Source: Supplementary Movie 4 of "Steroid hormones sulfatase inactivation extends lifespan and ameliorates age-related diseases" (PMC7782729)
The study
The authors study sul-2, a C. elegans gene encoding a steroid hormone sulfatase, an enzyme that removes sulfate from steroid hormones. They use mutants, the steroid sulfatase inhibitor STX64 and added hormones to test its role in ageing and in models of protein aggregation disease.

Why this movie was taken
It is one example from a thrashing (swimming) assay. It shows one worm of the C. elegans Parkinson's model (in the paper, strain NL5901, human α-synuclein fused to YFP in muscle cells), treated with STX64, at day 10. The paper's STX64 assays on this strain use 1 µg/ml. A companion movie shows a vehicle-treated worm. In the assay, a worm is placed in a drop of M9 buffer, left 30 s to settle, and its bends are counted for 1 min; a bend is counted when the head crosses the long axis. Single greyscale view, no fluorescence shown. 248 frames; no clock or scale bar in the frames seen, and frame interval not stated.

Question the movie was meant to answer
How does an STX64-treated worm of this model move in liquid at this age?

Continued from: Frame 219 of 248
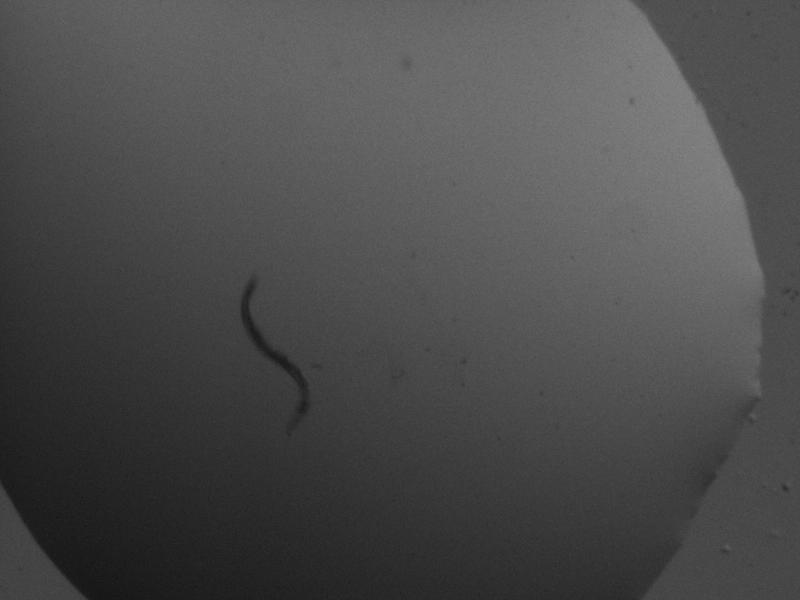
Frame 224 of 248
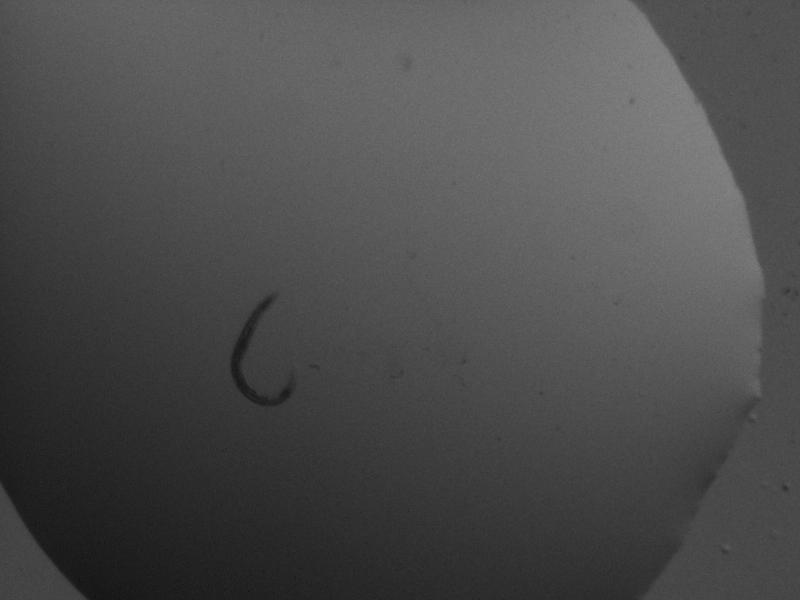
The worm cuts short the stroke it had just begun and returns to its former side. The opposite bend fades in about two frames as the front half sweeps across and straightens by 221; it had reached about 40% of the way along the body and never visibly curved the rear.

A fresh bend then appears near the head while midbody is almost straight, and deepens into a hook by 224 as the rear straightens. Drag may explain the tip's first lag, but its later inward curl needs local muscle shortening.

The head crosses back near 221, about five frames after it crossed near 216, adding a bend. This is the third such pair in a row, after 187–191 and 202–205: each time the head spends only three to five frames on the opposite side before returning. The head circuit can therefore switch rapidly, and its quick return probably overrides the previous wave before the body behind can follow.

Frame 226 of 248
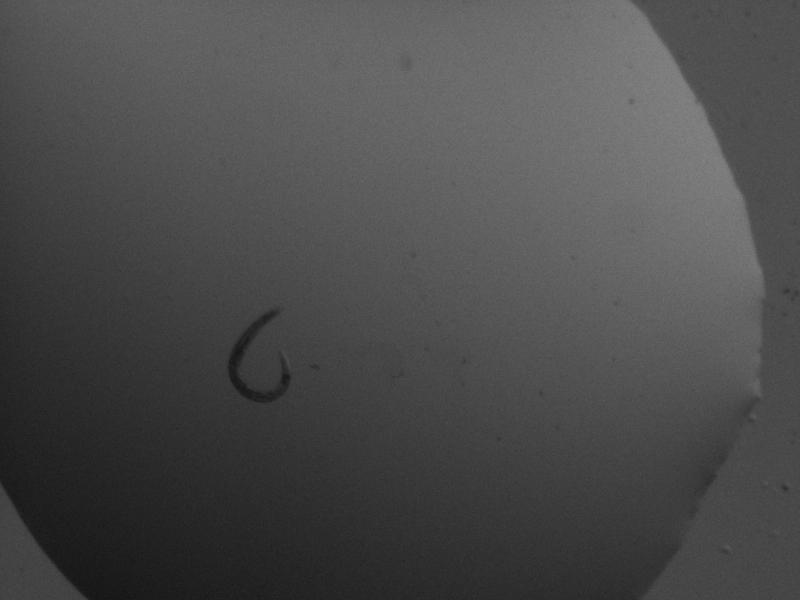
The worm spreads its new bend from the front into midbody, turning the hook into a nearly closed C. Muscle on the inner side is probably being recruited progressively tailward: the bend at midbody grows from about 55° to 80° between 224 and 226, while the gap between head and tail roughly halves to a quarter of a body length. The front keeps its deep bend of about 120°, and the pale head tip swings inward but stays fairly straight. The rear third has so far gained little, about 20–25°, so the tail is mainly carried inward by the bending ahead of it.

Unlike the opposite bend that faded by 221, this one passes midbody, so conduction along the body still works at least on this side. That fits the failed stroke being overridden by an early switch, rather than blocked farther back, although weaker drive to the opposing muscle remains possible. The head does not cross over, so no bend is added.

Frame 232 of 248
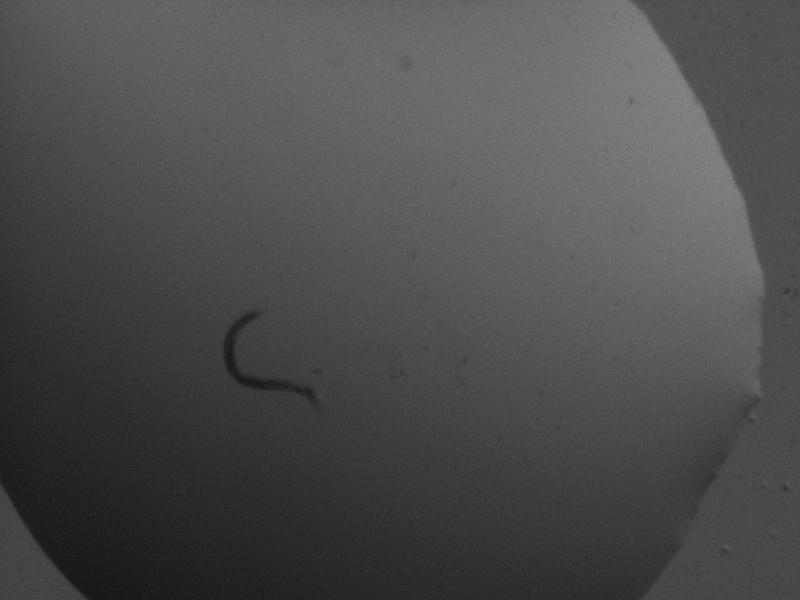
The worm starts its next reversal at the head while the previous bend is still moving into the rear. The nearly closed C barely changes until 227. The tail then curls in further by 228–229 as the head begins to open; the head end sweeps outward through 230 and straightens by 231, and by 232 the pale tip curves to the opposite side, leaving an S. The tip leads this swing rather than trailing it, so muscle on the new side is probably contracting rather than being bent by drag.

The old bend persists and concentrates in the rear, which reaches about 65°, as the front reverses. This is the tailward wave of forward swimming, and it now runs to the rear third, farther than in most early strokes.

The head crosses near 231, ten frames after its last return and 15 after the previous outward crossing, so the lopsided cycle keeps its pace. Whether this opposite bend spreads or is overridden, as by 221, is still open.

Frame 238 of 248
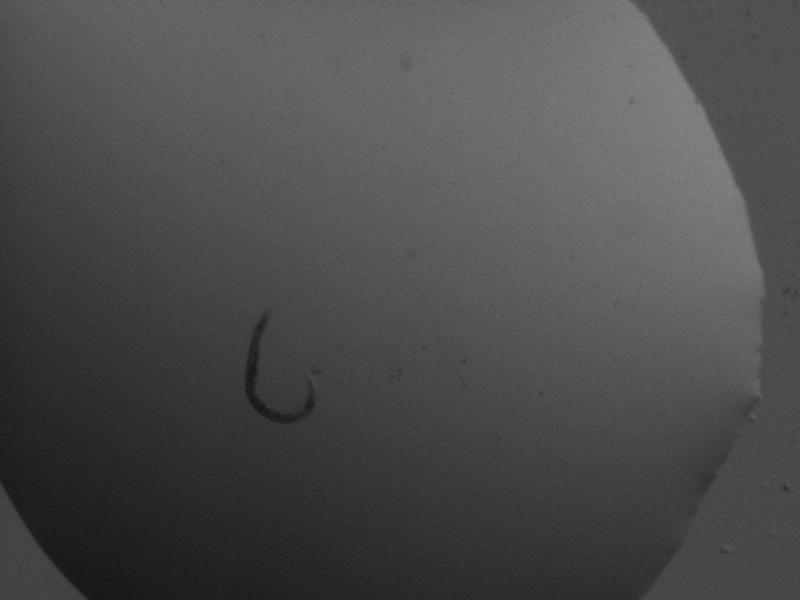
The worm again cuts short its opposite stroke and returns to the side it now favours. The reversal begun near 231 strengthens at 232–233, then flattens at 234 as the head tip turns back. The body is almost straight by 235, and a fresh hook forms from 236 and deepens by 238. The tip curls ahead of the regions behind it, so active shortening on the hook's inner side is likelier than drag alone. The old bend shrinks into the tail, as a tailward wave should.

The opposite bend reaches only about 40% of the way along the body and never becomes a clear curve in the rear, as by 221. Probably the head circuit's early switch overrides it, perhaps through unequal dorsal and ventral drive.

The head crosses back near 235, about four frames after its last crossing. The hook-to-hook cycle takes 14 frames, with crossings in uneven pairs, so the worm makes nearly as many head crossings per frame as in its early 11-frame cycle, although half its strokes are weak.

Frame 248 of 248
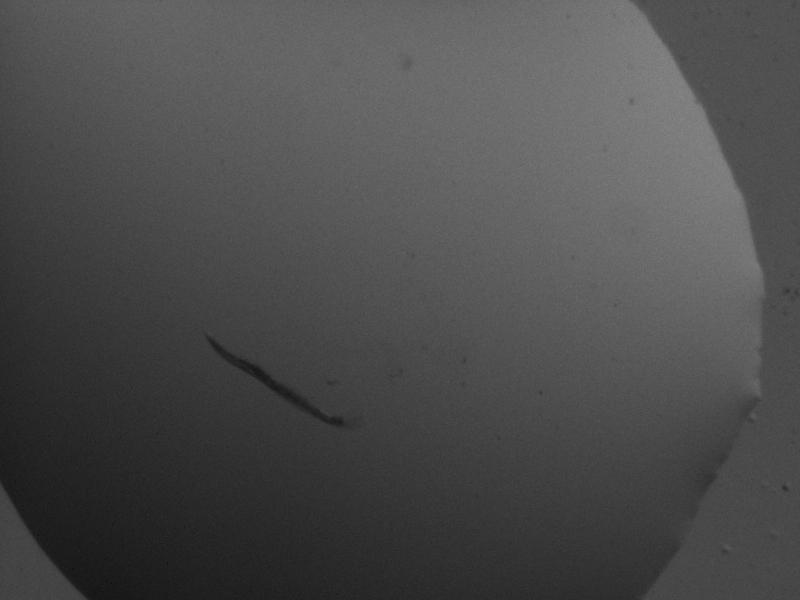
The worm ends the movie by repeating its lopsided stroke: a deep bend to the favoured side, then a brief opposite bend that fades. The hook closes by 240–241, the head sweeps outward by 243, and its tip curves to the other side at 244–246 while the old bend retreats into the rear. By 248 the body is nearly straight and the tip turns back, so one crossing is clear and the return is only beginning.

Outward crossings near 187, 202, 216, 231 and 244 make this a regular cycle of 13–15 frames, slightly slower than the early 11. Such regularity suggests a steady imbalance in drive to the two sides rather than separate failures. A fixed weakness of one muscle side is less likely, because in the first half of the movie the head was held just as long to the other side; however, the worm may have rolled over around its backward-travelling bend, which would swap the sides seen here. In other work asymmetric swimming increases with age (PMC4102393).

At day 10 this treated worm still swims with strong, coordinated but uneven bends; whether STX64 helps requires the vehicle comparison and scored counts.

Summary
This worm swims by alternately shortening dorsal and ventral body-wall muscle. From other work, cholinergic motor neurons drive one side while GABAergic neurons relax the other, and motor neurons pass each bend along the body. The pale, pharynx-bearing end is almost certainly the head: it can be followed as the same end throughout, looks blunt when sharp, and leads nearly every bend. In frames 1–134 the worm alternates quick swimming, best from 25 to 50 with a full cycle of about 11 frames, with dwells of 11–18 frames bent to one side (10–24, 50–63, 64–74, 86–97, 102–120, 121–134). Each crossing takes only three or four frames, and most bends fade past midbody. From 144 to about 160 a bend arises in the rear and moves headward, probably a short spell of reverse swimming. The worm then hooks and curls into a near ring (165–185). From about 187 to the end it keeps a lopsided rhythm of 13–15 frames: a deep bend to one side that reaches the rear, then a weak opposite bend that fades within the front 40% of the body. The worm stays within half a body length of its starting place.

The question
This treated day-10 worm moves actively, with strong bends to both sides but an uneven rhythm. Its front bend changes sides about 29 times in 248 frames. The companion vehicle worm, measured the same way over 248 frames, never makes a full reversal of its front bend (none beyond 20° to the opposite side); it mostly holds a hook and sways slowly, and its front bend changes about a third as fast per frame. The difference is in the direction of better movement with STX64, but it is one worm each, chosen as examples, and the frame intervals are unknown, so neither bends per minute nor an effect size can be given. Contraction and conduction along the body still work, as the spread of the bend from hook to rear at 224–233 shows. No fluorescence shows whether α-synuclein aggregation changed.

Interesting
1. The worm often holds a bend, loosens and retightens it, then crosses quickly (10–24, 50–63, 86–97, 102–120). Head-circuit switching may be delayed more than muscle contraction is weakened, or this may be a normal gait change. Confidence is high for the pattern, low for the cause. Calcium imaging of head motor neurons and muscle, in treated, vehicle and wild-type worms, would test it.

2. A headward-travelling bend (144–160) separates two ways of swimming: before it the rear third stays nearly straight, afterwards it bends strongly to one side. Reverse swimming occurs briefly in normal worms, and both curling and asymmetry rise with age (PMC4102393). Confidence is high for the headward wave, low for its cause. Imaging A- and B-class motor neurons across such an episode would show whether the backward circuit was engaged.

3. Late strokes favour one side (187–248), whereas the longest early holds were often on the other, so fixed damage to one muscle side is not the simplest explanation unless the worm rolled. The weak opposite bends may be overridden by the head's early return. Confidence is high for the asymmetry, low for its cause. Identifying dorsal and ventral sides by the vulva would settle the roll, and optogenetically holding the head bend should rescue spread only if override is the cause.

